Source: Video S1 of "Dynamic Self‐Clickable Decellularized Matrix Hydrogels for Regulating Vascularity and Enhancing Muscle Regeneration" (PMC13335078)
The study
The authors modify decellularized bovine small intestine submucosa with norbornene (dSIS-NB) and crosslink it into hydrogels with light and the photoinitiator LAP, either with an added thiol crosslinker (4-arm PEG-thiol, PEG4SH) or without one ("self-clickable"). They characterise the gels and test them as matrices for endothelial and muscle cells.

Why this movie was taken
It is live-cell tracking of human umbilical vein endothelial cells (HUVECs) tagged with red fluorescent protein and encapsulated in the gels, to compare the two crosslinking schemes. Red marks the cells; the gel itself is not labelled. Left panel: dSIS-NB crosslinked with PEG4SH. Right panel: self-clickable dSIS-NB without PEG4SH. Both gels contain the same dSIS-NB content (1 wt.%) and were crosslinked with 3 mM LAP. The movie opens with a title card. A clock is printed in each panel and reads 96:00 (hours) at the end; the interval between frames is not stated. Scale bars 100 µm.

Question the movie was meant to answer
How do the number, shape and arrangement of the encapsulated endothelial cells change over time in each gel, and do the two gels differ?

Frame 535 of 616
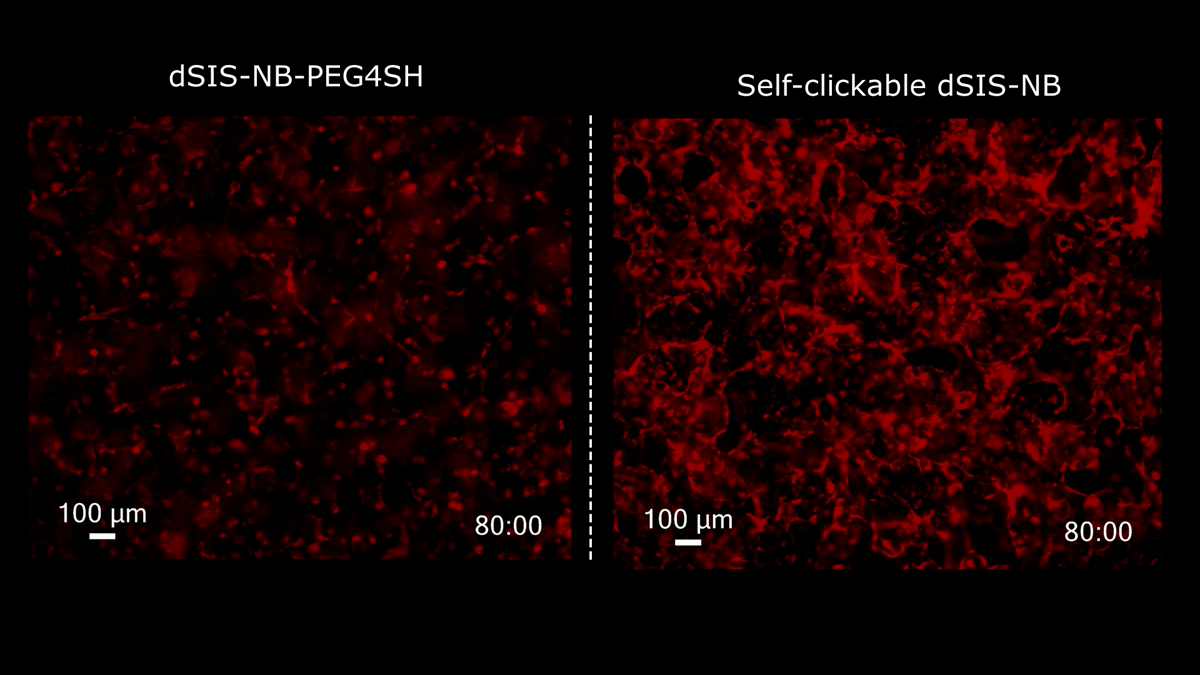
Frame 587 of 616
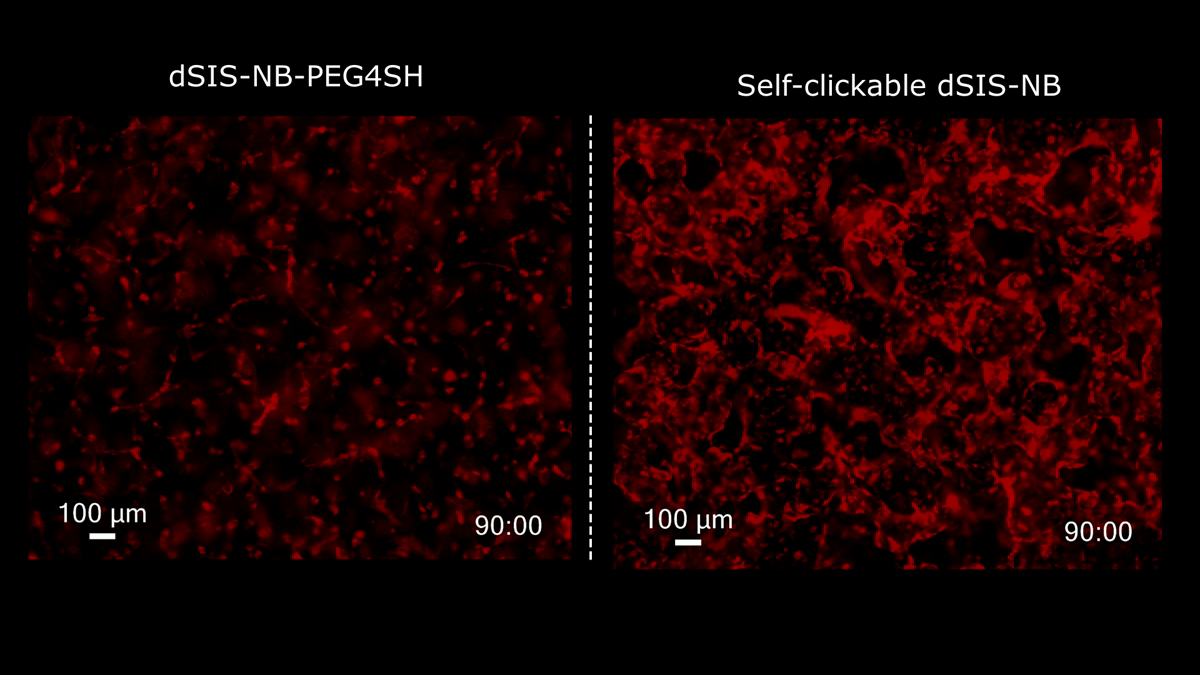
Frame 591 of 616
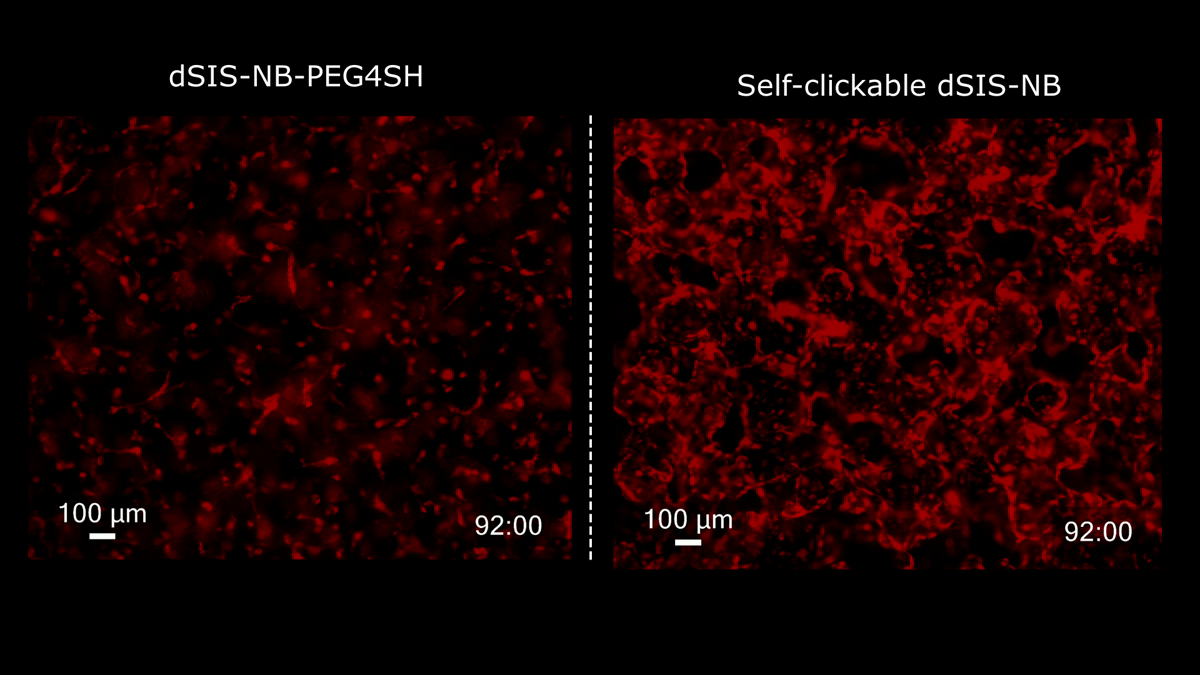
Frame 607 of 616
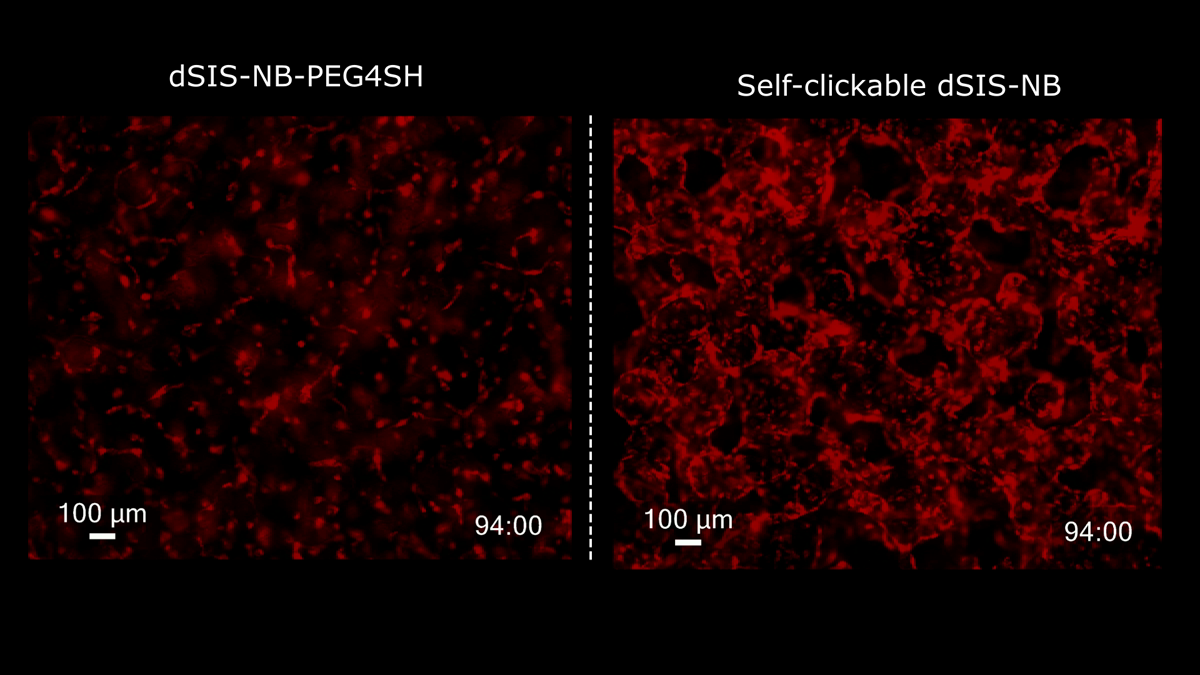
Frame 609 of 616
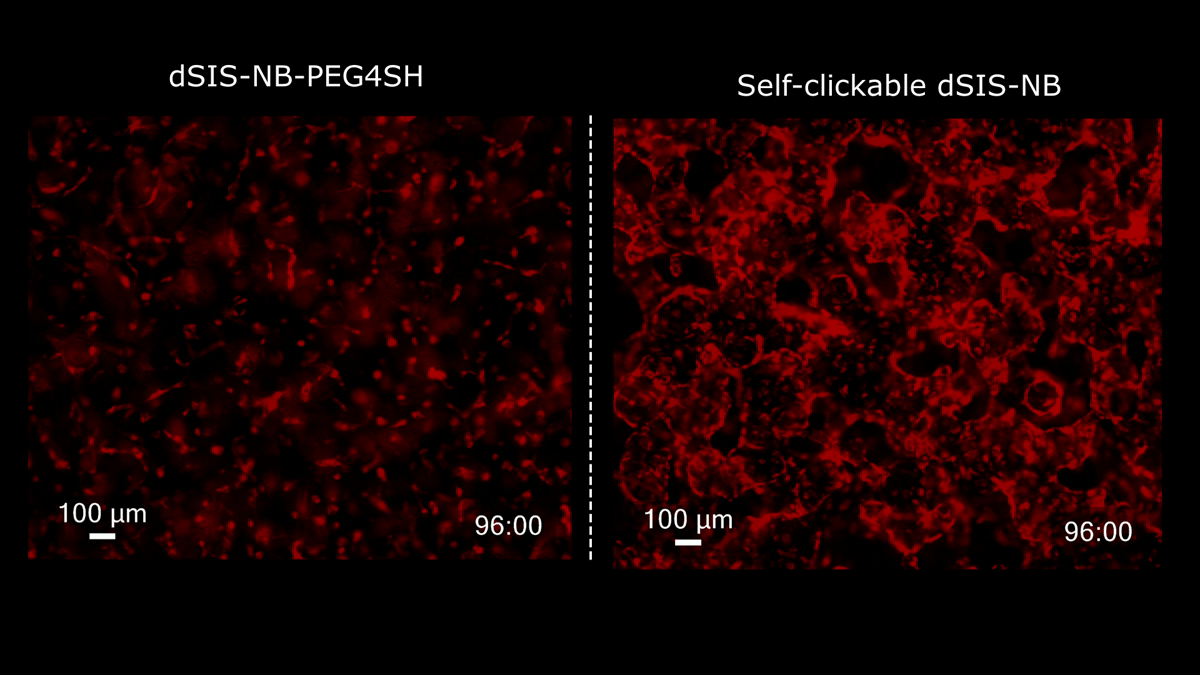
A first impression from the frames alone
Cells border wide, lasting cavities from about 68 h. Seen: from 68-72 h endothelial cells form smooth curved rims around openings roughly 100-300 µm across. At least one stays in place from about 68-72 h to 96 h, and no comparable opening forms in the PEG4SH gel. Established: lumens made by HUVECs in collagen or fibrin are usually much narrower, and traction plus proteolysis can open holes in weak matrices. Inference: these may be matrix failure whose exposed surfaces the cells then line. If so, the gel that looks best for vasculogenesis could partly be a degrading gel, which would change how the comparison is read.

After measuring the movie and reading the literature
Wide cell-lined openings appear in self-clicked gel
By four days, human endothelial cells in the more easily digested of two gels border several lasting openings roughly 70–200 µm wide; the source paper already shows such openings and reports channels over 100 µm, and the movie cannot tell vessel lumens from holes in the gel.

Nothing in this movie can decide what the openings are: the gel is unlabelled, there is no depth information, and no inhibitor or cell-free control was filmed. What can be checked is whether they exist, when they appear and whether the other gel has them.

They exist. Endothelial cells in the self-clicked gel spread and join over two days, and smooth dark openings with bright cellular borders then appear. At 96 h, 7 of 18 measurable openings have a nearly continuous border, against 2 of 38 in the PEG4SH gel (p = 0.003). That contrast is late and rests on one field per gel: at 84–88 h it is 12 of 73 against 10 of 111, not significant, and another detector found 5 in the self-clicked gel as early as 40 h. Dark patches as such are no rarer with PEG4SH and last there too, because its cells hardly move. The first reader's 'no comparable opening' is thus a little too strong.

Of the seven rimmed openings, all stay dark for at least 8 h, five for 16 h and three for 24 h, so 68–72 h dates only some of them. They measure 69–163 µm; the largest visible one, missed by this detector, grows from 66 µm at 76 h to 207 µm at 96 h. All seven sites were earlier at least as bright as the panel mean, so they are probably cleared and not always empty, although cells at other depths could have supplied that light. Movement around six of seven is outward, but too slight against random sites to show retraction.

The source paper already covers the phenomenon. It reports day-4 channels over 100 µm, none with PEG4SH, and suggests faster proteolysis as the cause. Its stained gels show VE-cadherin and actin around similar openings, with endothelial layers beside dark spaces in section, and Fig. 4a appears to print this very field.

I therefore favour ordinary remodelling of a soft, degradable gel, giving lumens or lined gaps (about 60%, inferred). Gel-filled spaces between cords (20%) and net matrix failure (15%) stay open. Collagenase loss and shrinkage with muscle cells make failure conceivable, and very plastic gels elsewhere collapse after 72 h despite high coverage, while more degradable gels simply give wider tubes. Reflectance imaging of the matrix in confocal stacks over 48–96 h would settle it.

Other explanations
1. Net matrix failure with cells lining the exposed surface (first reader; about 15% as the main cause). For: faster collagenase loss, contraction by C2C12 cells, late outward growth. Against: both gels keep most of their mass in enzyme-free buffer, though over only 2.5 h; local displacement around openings is small and barely above random sites, so no large retraction is seen, though 2-h sampling makes the flow estimate crude. Gel mass with endothelial cells was not measured by anyone.
2. Intact gel 'pillars' between the cords of a plexus (about 20%). For: day-2 stained gels show dark meshes between cords, and the asterisked lumens lie inside the cords. Against: sites were bright earlier in 7 of 7 and several openings grow; out-of-focus light could explain the former. Not excluded.
3. Focus, drift or display artefact (about 5%). For: out-of-focus haze; single-image brightness jumps in the left panel. Against: 7 of 7 stay dark for at least four successive images, at staggered onsets.

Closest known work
PMC13335078 (source, opened): nearest. Same cells, gel and openings, reported as channels >100 µm and linked to faster degradation. Left over: only timing and growth of individual openings, and the fact that lumen versus hole is untested.
PMC10721650 (opened): dispersed HUVECs in gels of tunable plasticity; largest lumens at medium plasticity, while high-plasticity gels have the most coverage and collapse or shrink after 72 h. Nearest precedent for a permissive gel that looks best while failing; differs in material and in not following lined openings.
PMC8184799 (opened): more degradable synthetic gels give longer, wider endothelial tubes; same direction, but sprouts from a parent channel.
PMC5809876 (opened, only reference passages matched) and PMC12027365 (opened, short record only): no result used. PMC11109655: abstract only, not opened.

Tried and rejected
Largest-empty-circle counting with a strict rim rule found almost no rimmed circles (at most one, self-clicked at 88 h) although some are visible, so its null is not used. A finer ring detector printed nothing and was replaced by a downsampled one, which itself gave 5 in the self-clicked gel at 40 h. Rejected as evidence: total dark area (greater in PEG4SH), cleared area (8.3% against 7.4%) and pattern persistence (higher in PEG4SH). Optical flow around openings was too weak to show retraction. The border-continuity detector missed the largest visible opening.

